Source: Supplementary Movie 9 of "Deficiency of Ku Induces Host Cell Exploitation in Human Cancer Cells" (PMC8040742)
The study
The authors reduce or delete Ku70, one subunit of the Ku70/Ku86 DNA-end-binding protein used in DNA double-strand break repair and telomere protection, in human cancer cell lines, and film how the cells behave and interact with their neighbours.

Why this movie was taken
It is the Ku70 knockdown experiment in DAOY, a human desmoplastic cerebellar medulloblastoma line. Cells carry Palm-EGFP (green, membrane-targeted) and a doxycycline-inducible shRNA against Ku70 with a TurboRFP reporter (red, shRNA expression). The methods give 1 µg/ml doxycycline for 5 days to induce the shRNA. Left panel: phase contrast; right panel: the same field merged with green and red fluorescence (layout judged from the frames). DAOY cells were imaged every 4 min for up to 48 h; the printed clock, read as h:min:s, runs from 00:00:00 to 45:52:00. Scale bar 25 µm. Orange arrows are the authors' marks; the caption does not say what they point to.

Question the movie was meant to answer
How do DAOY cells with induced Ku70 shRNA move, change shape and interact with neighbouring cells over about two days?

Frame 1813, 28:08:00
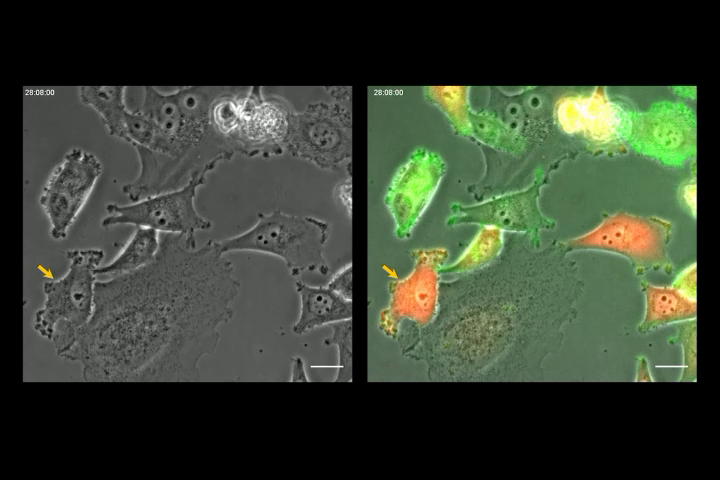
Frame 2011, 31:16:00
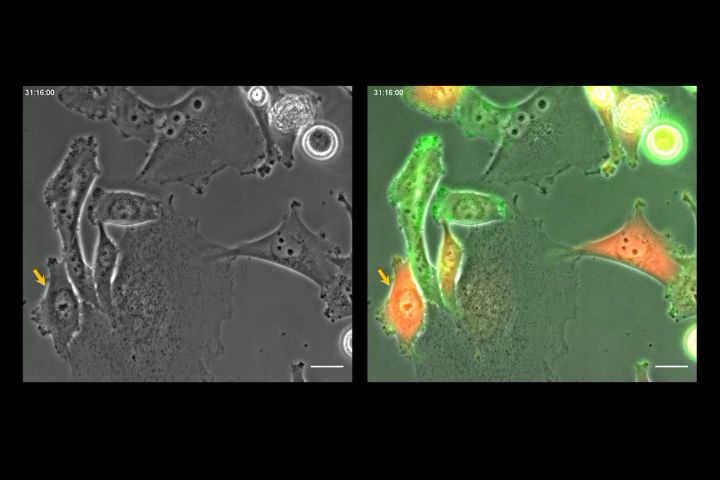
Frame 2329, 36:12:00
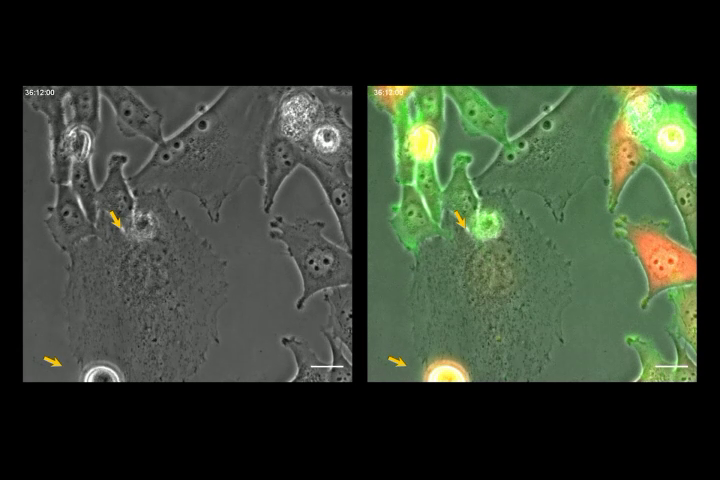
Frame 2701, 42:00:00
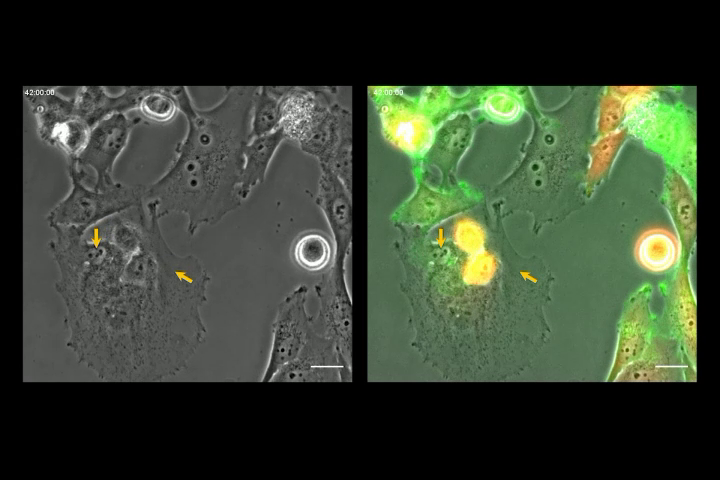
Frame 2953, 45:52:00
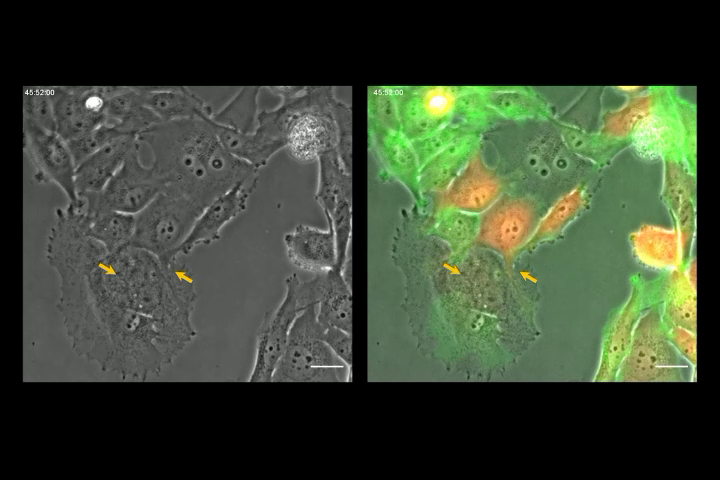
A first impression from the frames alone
A newborn cell appears to enter the giant cell, then flattens alive inside its outline. Seen: the daughter stays round but loses her halo at about 37:00-38:45. The halo returns as a crescent and then a ring by 41:24. She flattens with an intact nucleus and nucleoli by 41:56, still within the giant's outline. Known: entosis is often driven by detached or rounding, including mitotic, cells, and internalised cells can die, divide or escape. Inference: a transient live cell-in-cell episode fits, and so does passage beneath the giant. Because she shows no obvious TurboRFP, the behaviour may not require the shRNA in the entering cell.

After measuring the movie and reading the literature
Newborn cell survives hours within a giant's outline
In one filmed event, a newly divided cancer cell slips within the outline of a giant neighbour, stays round there for about five hours, then suddenly flattens alive and crawls within that outline until filming ends; whether it was inside, beneath or on top of the giant was not tested.

What cannot be settled comes first: this is single-plane phase and widefield fluorescence, with no section, no separate host label and no uninduced control. Whether the cell was inside, beneath or on top of the giant, and whether Ku70 matters, are untested.

The event itself is real, in 1 of 1 cell followed. A mother beside the giant divides at about 34 h. One daughter flattens within about half an hour; the other stays round, moves against the giant's nucleus and loses her phase halo. Peak brightness around her falls from 237 to about 123, then returns above 200 from 39.1 h as a crescent and later a ring. The mother gives 245-247 by the same measure. Between 41.80 and 41.95 h the ring collapses into a flat cell with clear nucleus and nucleoli.

She does not leave or die. For four more hours a sharp-edged green fan stays within the giant's outline, crossing from one side of its nucleus to the other, though partly hidden by a red pair from about 42.9 to 44.4 h. Her nucleus covers about 52 um in the last 1.5 h. A broad crawling cell is hard to fit in a sealed vacuole. Round cells lying on giants keep their halo at the start of this movie and in Movie 7, and the red pair that enters later dims to 162-175 and comes out as two flat cells. I therefore favour passage beneath the giant, at 0.45.

Several readings go the other way. Her halo returns to 242 while she is still within the outline; the crescent and ring suggest fluid around her; and the flattening is abrupt. A temporary enclosure that opened (0.30), or a position on top for part of the time (0.20), remain open. The red pair's dimming is uneven, and none of 5 other movies shows the full sequence. The first reader's point about the shRNA is weak: red in this cell is low but not separable from host glow.

The source paper already claims live invasion and exit, offers this movie as an example, follows this daughter with arrows, reports the same in intact DAOY cells and admits that docking and immersion could not always be separated. Entry after mitosis, live release and reversible entrapment are known. What is left is a timed description of one event, and a caution that within the outline need not mean inside the cell.

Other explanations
1. Transient entosis-like enclosure, then opening: 0.30. For: entry after mitosis, moving crescent, ring, sudden spreading. Against: no host membrane is resolved around her, and the last 4 h are not vacuolar.
2. On the giant's upper surface for some or all of the time: 0.20. For: the paper says docking and immersion were not always separable; the late ring equals a free round cell's halo; a fan could also crawl on top. Against: top-lying cells in Movies 7 and 9 keep their halo, and she lost hers for about 2 h.
3. Fusion: under 0.05. Discrete nucleus and sharp fan edges to the last frame.
4. Imaging artefact: under 0.02. Panel median is steady at 83-85 and neighbours stay sharp.
Ku70 dependence is not testable here.

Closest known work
Nearest: PMC8040742 (opened; source): same claim, cells and movie; differs only in not describing this episode.
PMC5505699 (opened): mitotic entosis, entry during or shortly after mitosis by one or both daughters, also in adherent HCT116. Differs: most inner cells die; enclosure proven by confocal and electron microscopy.
PMC10907354 (opened): review; 12-18% of internalised cells are released alive and can divide.
PMC8885815 (opened): reversible entrapment of MDA-MB-231 in RPE1, resolved within hours; two cell types, confocal-supported.
PMC8167051 (abstract only): leukocytes crawling under endothelium by TIRF; physical analogue.
Left as new: only the timed description of one event, halo loss, halo return, flattening and crawling within the outline.

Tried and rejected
Fan area by thresholding green minus blue: fails, the fan merges with the red pair and green neighbour. Red excess as proof of no shRNA: fails, background and host glow are of similar size. Core green as an EGFP-loss measure: disturbed by arrows and halo. Fusion: rejected on nucleus and fan edge. Literature leads (going under neighbours, DAOY cell-in-cell, leukaemia cells beneath stroma) gave no closer match.

